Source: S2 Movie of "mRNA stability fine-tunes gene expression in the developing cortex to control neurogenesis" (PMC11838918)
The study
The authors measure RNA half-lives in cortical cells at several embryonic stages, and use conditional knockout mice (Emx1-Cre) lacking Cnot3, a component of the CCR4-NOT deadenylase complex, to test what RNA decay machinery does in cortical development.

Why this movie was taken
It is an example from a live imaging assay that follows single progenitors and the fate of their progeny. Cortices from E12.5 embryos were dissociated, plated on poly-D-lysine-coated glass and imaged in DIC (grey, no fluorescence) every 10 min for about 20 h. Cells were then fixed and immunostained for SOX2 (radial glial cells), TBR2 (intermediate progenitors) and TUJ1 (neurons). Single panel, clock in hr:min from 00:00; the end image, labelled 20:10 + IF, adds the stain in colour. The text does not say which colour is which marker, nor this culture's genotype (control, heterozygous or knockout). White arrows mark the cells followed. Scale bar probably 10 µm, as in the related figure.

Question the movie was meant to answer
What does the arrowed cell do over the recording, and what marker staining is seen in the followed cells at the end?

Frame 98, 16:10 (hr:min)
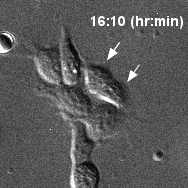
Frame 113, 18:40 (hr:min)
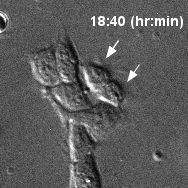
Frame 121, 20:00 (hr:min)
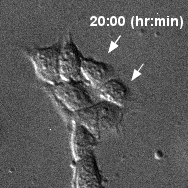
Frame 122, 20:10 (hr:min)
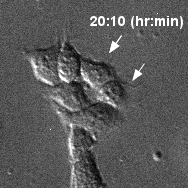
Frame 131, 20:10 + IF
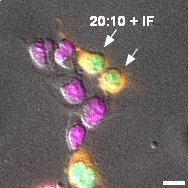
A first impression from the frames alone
A migrating, neuron-shaped cell appears to divide, and what lies there carries neuronal stain within about 3 h. Seen: this cell arrives with a leading process by 04:50-05:50, rounds from 16:10, is a sharp ball with a second lobe at 17:20 and is flat by 17:50. At its place the stain shows paired or lobed nuclei with the sisters' nuclear signal plus cytoplasmic signal, very likely TUJ1. Inference: if this was division, TUJ1 either built up in under 3 h or was already present in the mother. Established: neurogenic intermediate progenitors can begin neuronal expression before mitosis. It would be a live example of a cell with migratory neuronal shape that still divides. Part of the cell is out of view, so a different cell could have contributed the stain.

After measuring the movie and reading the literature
Unmarked edge cell may divide, then shows neuron stain
One long, thin cell, half hidden by the movie's lower edge, rounds up and probably divides, and less than three hours later a neuron stain plus two progenitor stains are seen there, which fits known behaviour of the cortex's neuron-making intermediate progenitors.

Three tests this claim needs cannot be run: seeing both daughters in an uncropped field, linking them to the stained nuclei, and measuring TUJ1 in the mother. What follows concerns one cell in one of two movies.

At E12.5 the mouse cortex makes neurons from radial glia, directly or through TBR2-positive intermediate progenitors. The first reader noticed an unmarked spindle-shaped cell that seems to divide late and asked whether a neuron-like cell had divided.

The cell is real. It enters with a tapered process by about 05:00 and stays at the lower edge. It rounds unsteadily from about 16:10, is a ball with a second lobe for one frame at 17:20, and is flat with fine processes by 17:50. The arrowed division shows the same order. Against this, the lobe is smaller than the ball, and neighbours round up without dividing at that time. I put division at about 70%.

The stain needs two corrections. It sits 5-13 pixels higher than the last live frame, unevenly. After a 12-pixel shift the TUJ1 cap meets the tracked cell's top, but the nuclei lie largely in or below the clipped strip, and another stained object lies close by. The nuclear signal has two lobes with a 20% dip, and an area above three unsplit nuclei. By the Fig 7D key these nuclei show TBR2 plus a SOX2-like signal, blue 121-122 against 44-48 in the two arrowed sisters. That suits recent progeny of a progenitor better than a committed neuron. I put the pair being this cell's daughters at about 55%.

Shape is weak evidence: in S1 one of two SOX2-positive daughters has a long process and little TUJ1. Time after division does not alone explain TUJ1: the two daughters of the upper-left cell, born at about 14:20-14:40, are SOX2-type without clear TUJ1, though one lies beside a TUJ1-positive sister.

Whether TUJ1 built up after division or was already in the mother is untested. Neither would surprise. In slices of this age a Tubb3 reporter appears 45±23 minutes after basal-progenitor mitosis, which its authors read as onset before mitosis, and transcriptomes place neuronal programmes in intermediate progenitors before division.

The source paper does not mention this cell and Fig 7D crops the pair out. About 30% of control divisions there are symmetric neurogenic, so such an event is expected. Verdict: a probable, half-hidden division of an ordinary neurogenic progenitor; the biology is already known.

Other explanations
1. Transient rounding with a bleb, no division (about 0.3). For: one-frame, smaller lobe; rounding relaxes at 100; the upper-left cell rounds for hours without dividing then. Against: rapid re-spreading as in the arrowed division; two-lobed stain.
2. Division real, but one or both nuclei belong to a neighbour below the view (about 0.2). For: nuclei largely in or below the clipped strip; another stained object close by. Against: the TUJ1 cap fits the tracked cell and is continuous with the nuclei.
3. One bilobed nucleus or two overlapping cells present all along (included in 1 and 2). For: peaks only about 9 px apart. Against: area at least 468 px versus 184-349 px in three unsplit nuclei.
4. A committed migrating neuron that divided (about 0.05). For: tapered process, TUJ1 at the end. Against: SOX2-like plus TBR2 signal; in S1, 1 of 2 SOX2+ daughters bears a long process with red only about 4-11 units above background, so a process does not identify a neuron.
5. TUJ1 simply follows time after division. Against: the upper-left cell divided at about 14:20-14:40, its 2 daughters stay side by side to frame 122, and they are SOX2-type with centre red-minus-blue of 3-4. The second's surround reaches 48, beside a TUJ1+ sister, so spill-over cannot be excluded.

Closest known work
Nearest: PMC2398773 (opened; Attardo et al. 2008). Live imaging of Tis21-nucGFP/Tubb3-mGFP slices, E10.5-E12.5: 64 of 83 basal-progenitor divisions symmetric with an overt or highly probable neuronal fate; Tubb3 reporter 45±23 min after mitosis (n=48, earliest 12 min), read as onset before mitosis; cites earlier beta-III-tubulin staining in non-surface dividing cells. Same: neuronal tubulin within 3 h of a neurogenic division. Differs: slices and live reporter, not dissociated cells with end-point stain. Left as new: at most 1 clipped example in a dish, with spindle shape and a SOX2/TBR2/TUJ1 overlap.
PMC8313239 (opened): intermediate-progenitor transcriptomes, E14.5; argues that neuronal polarity, axon and excitability programmes begin before mitosis. Expression data, no filming.
PMC11838918 (source, opened): same assay, pooled fates only.
PMC3179506 (listing only, a check, not opened): time-lapse of symmetric neurogenic divisions in postnatal dentate gyrus.

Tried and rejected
DIC contrast range as a mitosis detector: highest at the right frame in the candidate (219), and high in the marked cell (203), but 204 at frame 91 without division. Rounding as a sign of mitosis: fails, as other cells in the field round without dividing at that time. Cell width at fixed rows: noisy, uninformative. Splitting the nuclei in green: near saturation, blue used. Taking stain and DIC as aligned: offset 5-13 px and uneven. Repeated frames: only the end hold, 122-130.

